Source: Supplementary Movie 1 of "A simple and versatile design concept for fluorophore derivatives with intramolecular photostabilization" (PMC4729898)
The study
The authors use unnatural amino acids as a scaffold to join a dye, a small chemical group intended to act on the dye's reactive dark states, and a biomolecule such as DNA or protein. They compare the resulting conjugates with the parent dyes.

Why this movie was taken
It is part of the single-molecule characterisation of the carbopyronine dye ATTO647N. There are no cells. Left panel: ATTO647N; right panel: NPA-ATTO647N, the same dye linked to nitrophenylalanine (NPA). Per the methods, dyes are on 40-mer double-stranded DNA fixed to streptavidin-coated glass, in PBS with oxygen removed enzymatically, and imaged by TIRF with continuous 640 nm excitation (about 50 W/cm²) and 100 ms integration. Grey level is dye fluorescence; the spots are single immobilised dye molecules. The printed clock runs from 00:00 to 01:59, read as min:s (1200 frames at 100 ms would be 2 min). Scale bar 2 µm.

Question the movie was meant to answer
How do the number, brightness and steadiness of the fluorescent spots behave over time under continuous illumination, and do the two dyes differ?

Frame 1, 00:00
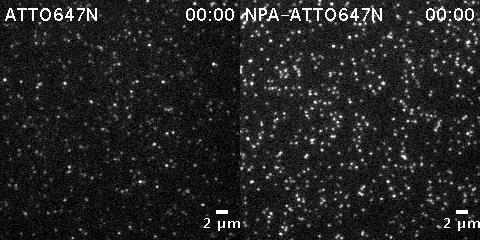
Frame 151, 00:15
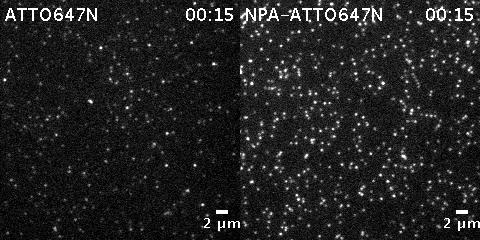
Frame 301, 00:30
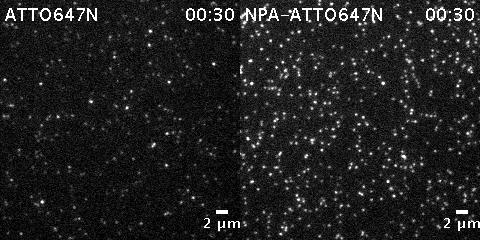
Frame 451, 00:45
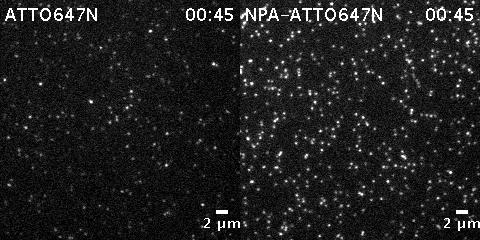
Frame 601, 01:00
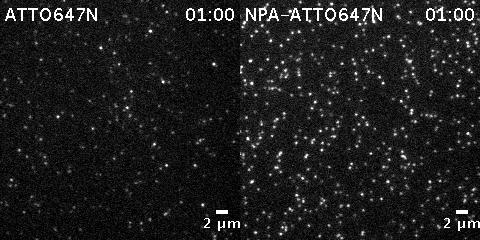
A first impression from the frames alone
The NPA link changes blinking strongly but permanent loss only modestly. From the traces in my notes: parent dyes fluctuate about two to four times as much at equal brightness, yet summed fluorescence falls about 12% per 15 s for parent and 7% for NPA. Inference: the dark states the nitrophenyl group removes may not be the main gateway to bleaching, or the group may open a bleaching route of its own through the radical left after electron transfer. However, an NPA dye that is dark less often also goes through more excitation cycles, so loss per photon could differ far more than loss per second.

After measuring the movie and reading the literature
Steadier dye gains more photons than lifetime
Attaching a nitrophenyl group almost abolishes the flicker of a red dye but only about doubles how long it lasts in this movie; per unit of light emitted it lasts five to seven times longer, so the modest gain in time does not show that flicker and bleaching are unrelated, and the source paper already plots all of these quantities.

What cannot be tested here comes first. Deciding which excited state leads to bleaching needs several laser powers and direct triplet or radical yields. This movie has one power and one field per dye, so everything about mechanism below is inference.

The observation is real. I followed 211 parent and 215 NPA spots. The parent flickers with an excess CV of 0.75, NPA with 0.10, and 2.4 to 4.8 times more at matched brightness. Loss differs less: 124 of 211 parent and 62 of 215 NPA spots were gone by the end, or 125 and 82 with a relative threshold. On-time per loss rises 2.6 or 1.9 fold. A cruder whole-panel sum gave almost equal losses, 6.3% and 5.7% per 15 s; I trust the spot-level data, where empty positions serve as a control.

The reader's caveat is confirmed: NPA emits 5 to 7 times more light per loss. The per-second comparison is therefore no evidence that dark states are not the main gateway, because an NPA dye spends far more of each second cycling. A two-state model puts 83 to 90% of parent loss in the dark state, and 73 to 95% when its assumptions are varied. I hold this at about 0.65, because several results weaken it. Scaling the paper's autocorrelation amplitude (Fig. 3c) down to the TIRF power gives about 33% dark time, not 73%; the share then falls to about 62-72%. Per second, the dark state is only two to three times more hazardous than cycling, or equal in the least favourable setting. Blinkier single-level parent spots were lost more often (52 of 77 against 39 of 78), but this is borderline once brightness is adjusted and absent over all 198 spots.

Residual loss in NPA may be incomplete quenching, singlet bleaching or a nitro-radical route. Solution Trolox gives more photons (2.0 against 0.86 million), so NPA does not reach the floor; the authors point to linker geometry.

The source paper already reports the observation. Text and Fig. 4c give 138 and 212 s, SNR 1.6 and 11.6, and 1.9e5 and 8.6e5 photons; Fig. 3c,d and Supplementary Figs 5 and 6 show the traces. A review states that triplet suppression does not fully prevent bleaching. Movie 2, another dye under STED, fades more slowly with NPA, as in Fig. 9f, but cannot test blinking.

Conclusion: true and already plotted. The per-photon caveat holds; the proposed mechanism is untested.

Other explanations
1. Dark states are not the main gateway (reader's first reading). For: time gain only 1.9-2.6x; the within-parent link vanishes after brightness adjustment over all 198 spots (z 0.4-0.7); dark and cycling hazards per second can be equal in one model setting. Against: 5-7x more light per loss; solution Trolox raises photons about tenfold, 1.9e5 to 2.0e6. About 0.25.

2. The nitro group opens its own bleaching route. For: NPA yields 8.6e5 photons against 2.0e6 with Trolox. Against: incomplete quenching predicts the same; the authors point to linker geometry. No test in the movie. As a contributor about 0.25; it can coexist with either gateway view.

3. Incomplete quenching hidden within 100 ms frames. For: NPA CV of about 0.1 permits 1-2% dark time at 29 ms, and more if the dark state is shorter. Against: Fig. 3d autocorrelation is nearly flat. As the source of residual NPA loss about 0.45.

4. Measurement bias (doublets, threshold, clipping). Restricting to one brightness class leaves 124-126 s vs 243-334 s. Changes size, not direction. About 0.05 as a full explanation.

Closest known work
Nearest: PMC4729898 (source, opened): same dyes, same movie, same blinking, lifetime and photon contrast. Left over as new: nothing in the observation; only an inferred split of bleaching routes.

PMC8948665 (review, opened at passages): blocking the triplet does not completely prevent bleaching, implying a second, radical/photoionisation route; shows NPA-ATTO647N in STED. Same general idea; not this measurement.

PMC8161535 (opened at passages): nitrobenzene-Cy3 gains photostability but not lower phototoxicity, tentatively ascribed to quenching mechanism. Different dye and endpoint.

PMC11239528 (opened at passages): COT-linked dyes with nearly 100-fold shorter triplets, up to 25-fold higher count rates, reduced bleaching. Different quencher and dyes.

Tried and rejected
Whole-panel summed decay suggested an early fast parent phase and nearly equal overall losses; per-molecule hazards did not show the early phase (1/h 144 s in 0-30 s, 128 s later). Blinking as an independent predictor of parent loss: tercile hazard ratio 2.5, but this shrank to 1.4-1.8 in narrower brightness classes, one interval including 1, and to about 1.05 per SD after brightness adjustment over all spots; no longer used as strong support. NPA flicker versus survival: no trend. Radial illumination as the cause of brightness spread: rho -0.03 and 0.04. Repeated frames and drift: excluded.

